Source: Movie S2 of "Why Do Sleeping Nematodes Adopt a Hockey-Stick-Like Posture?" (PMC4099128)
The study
The authors film C. elegans larvae around lethargus, the sleep-like state before each molt in which bouts of stillness and motion alternate. They examine body posture, body-wall muscle activity and movements, including possible rotation about the long axis, and build a mechanical model of the body.

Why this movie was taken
It belongs to the calcium imaging of body-wall muscles. One animal, otherwise wild type, expresses the calcium indicator GCaMP in these muscles (Pmyo-3 promoter; the methods give both GCaMP2 and GCaMP3), shown in grey, brighter when calcium is higher. The muscles form four lengthwise rows, two subdorsal and two subventral. For this imaging, late fourth-stage (L4) larvae were kept in PDMS chambers and recorded at 20× magnification; the caption does not state the stage of this animal. Single panel, 150 frames, played at 10× real time; frame interval and scale are not given. Head, tail, dorsal and ventral sides are not labelled.

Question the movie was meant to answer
How do body posture, body orientation and the muscle calcium signal on the two sides of the body behave over time, and do they change?

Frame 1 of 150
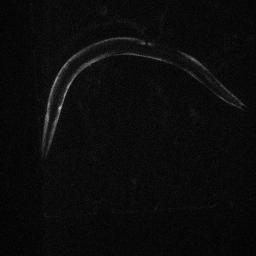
The body wall of this *C. elegans* larva is a hydrostatic tube bent by four lengthwise rows of muscle, two subdorsal and two subventral. In crawling worms, motor neurons excite muscle on one side while the opposite side is inhibited. Calcium rises in the excited cells, they shorten, and the body bends toward them. Because worms crawl lying on their side, these bends are dorsoventral. In lethargus, stillness alternates with movement, so the film can test whether a held bend needs continued muscle activity, and whether the animal rolls about its long axis.

Here the animal holds one broad bend over roughly half its body, while the rest is straighter, with a slight opposite curve toward one tip. GCaMP outlines both edges around a dark interior, which fits a worm on its side with left and right rows overlapping at each edge. The concave-side muscle is only modestly brighter in places, so strong one-sided activation is not obvious. Its band widens within the bend, perhaps where the rows are seen partly face-on. The convex side has a dark gap bordered by two small bright spots; low calcium, uneven expression or a local twist could explain it. One frame cannot show whether the larva is quiescent, nor which end is the head.

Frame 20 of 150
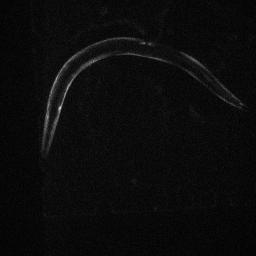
The larva is quiescent over this stretch: neither tip advances, the bend neither deepens nor travels along the body, and no calcium wave runs down either muscle side. In crawling worms, alternating dorsal and ventral activation would move the bends along the body, so that locomotor rhythm appears to be off here. The GCaMP signal along the concave and convex edges stays nearly level, with only flicker-sized variation, so the animal holds its curve without a visible new burst of calcium on the inner side. Passive mechanics of a relaxed body could hold it, though steady low muscle tone would look the same.

The dark gap on the convex side, its paired spots and the bright spot near one tapering end all keep their place and brightness. That argues against brief calcium transients and favours uneven expression, fixed anatomy or a standing twist. It also gives no sign of rolling so far. One still bout is not proof of lethargus.

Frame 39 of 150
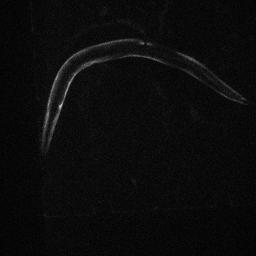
The larva leaves its still posture and slowly reshapes its midbody, with little net travel. Between about frames 31 and 35 the even arc begins to give way to a tighter bend nearer the end with the bright spot, while the neighbouring stretch toward the paired spots flattens and a shallower bend remains beside them. Such local redistribution of curvature, rather than uniform relaxation, suggests motor activity returning in one region.

GCaMP supports this on one side. Over the flattening stretch, muscle on the outside of the main curve brightens by roughly a quarter between about frames 32 and 39, while muscle on the inside there gains only a few percent and the rest of the body stays level. Calcium is probably rising in that outer muscle, and its shortening would flatten the stretch. The tightening bend shows no comparable rise on its inner side, so it may tighten partly because its neighbour straightens. A slight turn of the muscle rows could add to the one-sided change, but the bright spots keep to their edges, so the body has not visibly rolled. No calcium wave travels along the body.

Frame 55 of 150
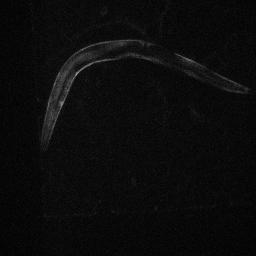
The larva now appears to begin a slight roll about its long axis, and calcium climbs in the bend as it does so. From about frame 47, GCaMP signal spreads from the convex-side muscle into the formerly dark interior, and the edge bands thin or dim, as expected if rows that overlapped at the edges start to separate and turn face-on. The turn is still small: the bright spot remains close to the concave edge through frame 55, although the paired spots have faded.

Turning alone should only redistribute light. Yet the signal summed across the bend is about a fifth above its resting level by frame 55, while both ends of the body stay within about a tenth of theirs. Most of the gain is on the convex side, so muscle on the outside of the bend is probably becoming active. In a published model, contraction on the convex side of a worm confined to a plane is relieved by rolling that muscle to the inside (PMC5384828), and the order seen here fits. Whether left and right rows differ cannot be told, because they overlap in this view.

The opposite half also straightens as its tip swings outward, without a travelling locomotor wave.

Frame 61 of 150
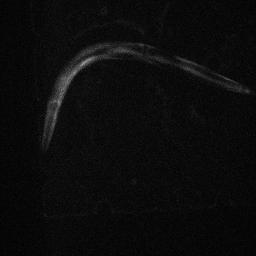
The larva's roll continues and speeds up at the end, carrying a muscle band toward the inside of the bend while both tips stay almost fixed. The broad GCaMP band, which had spread inward from the convex side, stands out in the interior of the tight bend from about frame 58. By frame 61 it lies close to the concave edge and is brighter, while the sharp edge lines fade. The paired spots' dark gap now reaches into the body, and the single spot, still near its edge at frame 59, has become a mark across it. Such coordinated displacement supports rotation more than a focus shift alone.

The band's brightening probably includes a real calcium rise: signal summed across the bend is now about 40% above rest, whereas the straighter half, which is also turning, gains only about a tenth. Overlap and depth still affect how sharp the band looks. The bend grows rounder between frames 60 and 61, so active shortening is plausible, but no travelling wave appears.

The midbody gap and spots may be the developing vulva, which would make the originally convex side ventral; that is a guess.

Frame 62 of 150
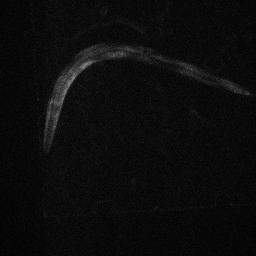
The larva keeps rolling about its long axis, and quickly: within one frame the transverse mark's brightest part crosses the body's midline, from the concave half to near the convex edge. This mark began as the single spot on the concave edge, so that region has probably turned well beyond a slight tilt, approaching a half-turn. The roll also reaches the straighter half, where paired edge lines give way to a broader, uneven central GCaMP band, as expected if muscle rows are turning face-on or the body is twisted there.

Near the middle of the bend, the interior band now lies at the concave edge, replacing the thin edge line. The bend and both tips nearly hold their places, so different muscle is coming to occupy the inner side. That side now carries about one and a half times the signal of the convex side. Row overlap contributes, but the summed signal in the bend is still climbing slowly, so raised calcium is the likelier main cause. No travelling calcium wave accompanies the roll.

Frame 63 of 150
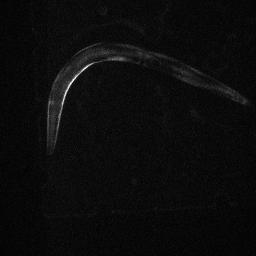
The bent half of the larva now appears to have completed about a half-turn and is back on its side. Sharp GCaMP lines again run along both edges, and the mark that began on the concave edge sits on the convex one, having crossed the body in about four frames. Muscle that started on the outside of the bend therefore now probably lines its inside. Because the curve stayed nearly in place, the bend has reversed dorsoventrally in the worm's own frame.

The concave line becomes by far the brightest signal yet, but this sudden jump is mostly optical: the rows swing edge-on and sharpen into a thin line, while the signal summed across the bend barely changes from the previous frame. The calcium rise is nevertheless real, because that sum already stood about 40% above rest and the newly inner side now carries about twice the signal of the outer side, where the two were equal before the roll. Calcium therefore climbed before and during the turn, and the contraction it drives may have helped cause the turn as well as hold the new bend.

The straighter half still shows broad interior signal without a comparable edge line, so it probably lags in the roll, leaving the body twisted near midbody.

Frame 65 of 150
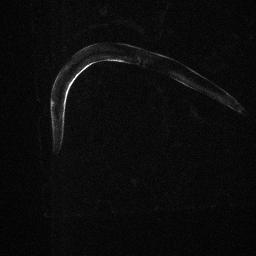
The straighter half of the larva catches up with the roll, largely undoing the midbody twist. Its broad interior GCaMP signal gives way to a thin convex line and a partial concave one by frame 65, although a band still lying inside the concave edge suggests some residual tilt. The gap in the muscle signal near midbody, first on the convex side, now interrupts the concave edge. Together with the mark settled on the opposite edge of the bent half, this second landmark strengthens the case for a half-turn. If the gap is the developing vulva, the bend has become ventral.

The newly inner muscle keeps its strong GCaMP signal through all three frames, while the convex muscle stays much dimmer. Both tips swing inward, closing the bend slightly. Sustained calcium on the shortening side fits active contraction better than a passively held curve, though edge-on overlap still adds brightness. The signal stays within the bend, with no travelling locomotor wave.

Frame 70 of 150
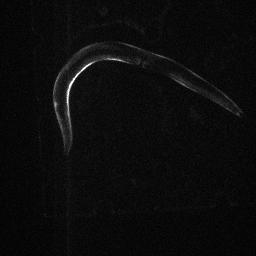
The larva has stopped rolling and is deepening its new bend with the muscle that now lines the inside. The end beyond the convex-edge mark swings steadily inward, slowing slightly by frame 70, so the tightest curvature now lies just to the midbody side of that mark. GCaMP on the concave side stays strong and is brightest at this same place, more than twice the signal of the opposite muscle, and reaches about its maximum. Because both landmarks hold their edges, changing orientation explains little of this contrast; sustained calcium on the shortening side, probably driving active contraction, now fits better. Inhibition of the outer muscle would help, but dimness alone cannot show it.

The opposite half moves little, though its inner band narrows toward the edge, as expected if residual twist is nearly gone. At the midbody gap, the paired spots show as two short, curved marks facing each other beside the concave edge, which modestly supports muscles flanking a developing vulva and hence a ventral bend. Curvature shifts only locally toward one end, so this is not yet a locomotor wave.

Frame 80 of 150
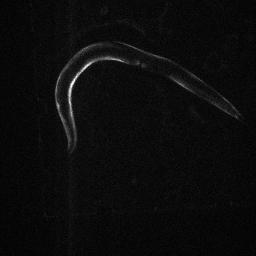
The larva keeps its reversed bend with calcium in the inner muscle still near its plateau. The bent end drifts slightly further inward and the stretch beyond the mark begins to curve the other way, but the main curve is otherwise nearly unchanged. The concave GCaMP line is sharp through about frame 75, then becomes dimmer and broader by frame 80. Most of this dimming is spreading of the same light, because the signal summed across the inner muscle falls only by about 5% from its maximum and remains about twice that of the convex side. Slight tilt or defocus of the inner rows is therefore the better explanation, with at most a small drop in excitatory drive. So far, sustained muscle activity accompanies the held bend.

Both landmarks keep their edges, so rolling has not resumed. The straighter half and the tip near the bend show cleaner paired edge lines, as if the last local twist is settling. The convex side dips slightly near midbody, but no locomotor wave follows.

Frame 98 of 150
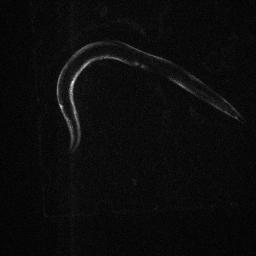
The larva settles back into stillness with its bend reversed, while calcium in the inner muscle now clearly declines. From about frame 83, GCaMP on the concave side fades along the bend, by roughly a sixth at the tightest part and by nearly a third in the stretch toward the paired spots, so the long bright line of frame 80 shrinks to a shorter segment by frame 98. The loss holds when the light is summed across the muscle, and the convex line and its mark stay level, so defocus or bleaching explains the decline poorly.

The main curve barely opens as this signal falls. Forming or deepening the bend therefore seems to need more activity than holding it. The inner muscle is still far from its pre-roll state, with almost twice the signal of the outer muscle, so continuing activity probably helps hold the posture alongside body mechanics.

The stretch beyond the mark curls toward the convex side by about 20 degrees more, and muscle inside this counter-curve brightens by roughly a tenth, which suggests a small local contraction. Both landmarks keep their edges, showing no return roll, and no locomotor wave follows.

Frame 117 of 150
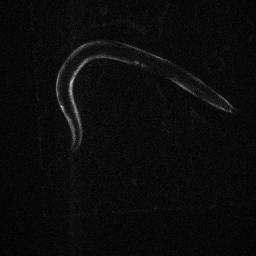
The larva stays parked in its reversed bend, but the straighter end briefly moves on its own. Its tip curls toward the concave side from about frame 101 to 107, then straightens by frame 111 and finishes swung slightly the other way, a little drawn in. A quick, reversible flexion confined to one tip suggests local neuromuscular activity and resembles head movement, so this end may be the head, though tail flicks cannot be excluded. GCaMP rises by a fifth to a third on both sides of this tip, peaking around frames 110-114 and easing afterward, without a one-sided difference. Co-activation of opposing muscle would fit the drawn-in tip, but a focus change or tissue bunching could also brighten both edges.

In the main bend, the concave-side calcium decline has slowed, and a short segment at the tightest curvature remains the brightest. The bend sharpens slightly there while the neighbouring midbody flattens, without a new calcium burst. The inner muscle still carries about 1.7 times the signal of the outer one, so residual activity remains a likely contributor to holding the curve. Both landmarks keep their edges, so the animal has not rolled, and the tip movement does not spread as a locomotor wave.

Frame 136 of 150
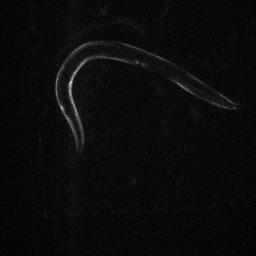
The larva keeps its reversed bend almost unchanged, and now the tip at the bent end moves while the rest of the body stays parked. That tip starts curled toward the convex side, straightens by about frames 127-130, then partly curls back by frame 136. The opposite tip also extends slightly and turns a little toward the convex side. Both movements stay local, so the neuromuscular system probably produces small adjustments at either end without engaging the locomotor rhythm. In the bent-end tip, GCaMP on the inside of the curl ebbs by roughly a tenth as the tip straightens, which fits release of a weak contraction but is close to the noise; the other tip shows no one-sided rise. Because both tips can move separately, tip flexion is weaker evidence for the head than I suggested earlier.

Calcium in the inner muscle of the main bend has stopped falling appreciably, and still clearly exceeds the outer side. A short segment at the tightest curvature remains brightest. Residual activity is the likeliest reason, although muscle bunching within the bend could add brightness. The midbody gap and the convex-edge mark hold their sides, so the animal has not rolled back.

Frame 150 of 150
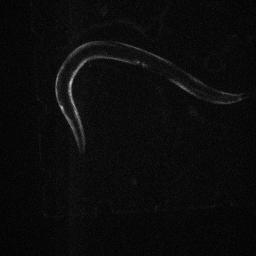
The larva ends the film at rest in its reversed main bend, with only its ends adjusting. The tip of the straighter half swings steadily toward the convex side, mostly by about frame 145, and stays there, leaving that end with a shallow counter-bend. The opposite tip uncurls and is nearly straight by about frame 148. Muscle on the inner side of the counter-bend shows no GCaMP rise, so the flexion probably needs only weak activity, below what this view resolves, or partly reflects relaxation of the opposing muscle.

In the main bend, the inner muscle's signal drifts down only slightly while the curve holds. It still carries about 1.7 times the signal of the outer muscle, and about a third more than the same muscle showed before the roll. The posture therefore persists with reduced but continuing calcium asymmetry, which points to sustained low muscle activity aided by body mechanics. In other worms, activating the sleep-promoting neuron RIS stops locomotion while muscle tone maintains the posture (PMC6736843).

The midbody gap and convex-edge mark keep their sides, so the half-turn persists to the end. Across the film, therefore, the body's curve outlasted a change in which muscles lined its inside. Without a stage or longer recording, lethargus remains likely but unproven.

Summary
The larva bends its hydrostatic body by shortening muscle along one side; elasticity can help hold the shape. In frames 1-20 it was still and curved, with balanced calcium signal on the two sides. From about frames 31-35 curvature shifted locally, and GCaMP began to rise in muscle on the outside of the bend. From about frame 47 muscle rows started to turn face-on, and by frame 61 the summed signal in the bend was about 40% above rest while both ends changed little. The bent half then rolled about a half-turn quickly, in frames 59-63, and the straighter half caught up by frame 65, so twist was briefly stored near midbody. The curve stayed almost in place, so muscle from its outside came to line its inside. Calcium there was near its maximum in frames 66-83 while the bend deepened and was held, then fell mainly by frame 98, leaving a lasting one-sided excess. Afterward only the tips flexed, separately. No travelling locomotor wave appeared. Half-turns like this are called flips and occur mostly in lethargus (PMC5384828), but one short film of unstated stage cannot prove that state.

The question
The movie answers this partly: clearly for posture and orientation, and fairly well for calcium once light is summed across the body. The larva kept a similar curve, later deeper, but rolled about a half-turn. The midbody gap moved from the convex edge (frames 1-55) to the concave edge (frames 65-150), and the bright mark near one end moved the opposite way. The two sides of the bend carried equal signal at rest. The outer muscle gained signal before the roll; once inside, it carried over twice the signal of the opposite side around frame 70 and still about 1.7 times at frame 150. The sudden brightening at frame 63 was mostly rows swinging edge-on. Left-right differences between rows, the cause of the roll, absolute timing and true dorsal and ventral sides remain unresolved.

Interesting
1. Calcium rose in the outer muscle before it rolled to the inside (frames 35-61). This fits a published idea that contraction on the convex side of a confined, bent worm is relieved by rolling (PMC5384828). I am moderately confident of the order, since early turning mixes the rows; causation is a guess. Imaging all four rows in three dimensions, while silencing one locally, would test it. The bent half also turned first, so torsion may start regionally and spread mechanically.

2. The bend held while calcium fell partway (frames 83-117), suggesting that forming a posture costs more activity than holding it. Yet the inner muscle stayed well above its pre-roll level, so holding probably still uses muscle tone. Optogenetic muscle relaxation during the hold, with a calcium-insensitive reference fluorophore, would test whether the bend opens.

3. The one-sided midbody gap and its paired spots sat on the convex edge before the roll and reappeared on the concave edge after it. They may mark the developing vulva and its muscles, making the bend dorsal before the roll and ventral afterward. This is a plausible guess; a vulval marker with brightfield staging would settle it. Repeating this in many animals would show whether rolls favour one final direction.

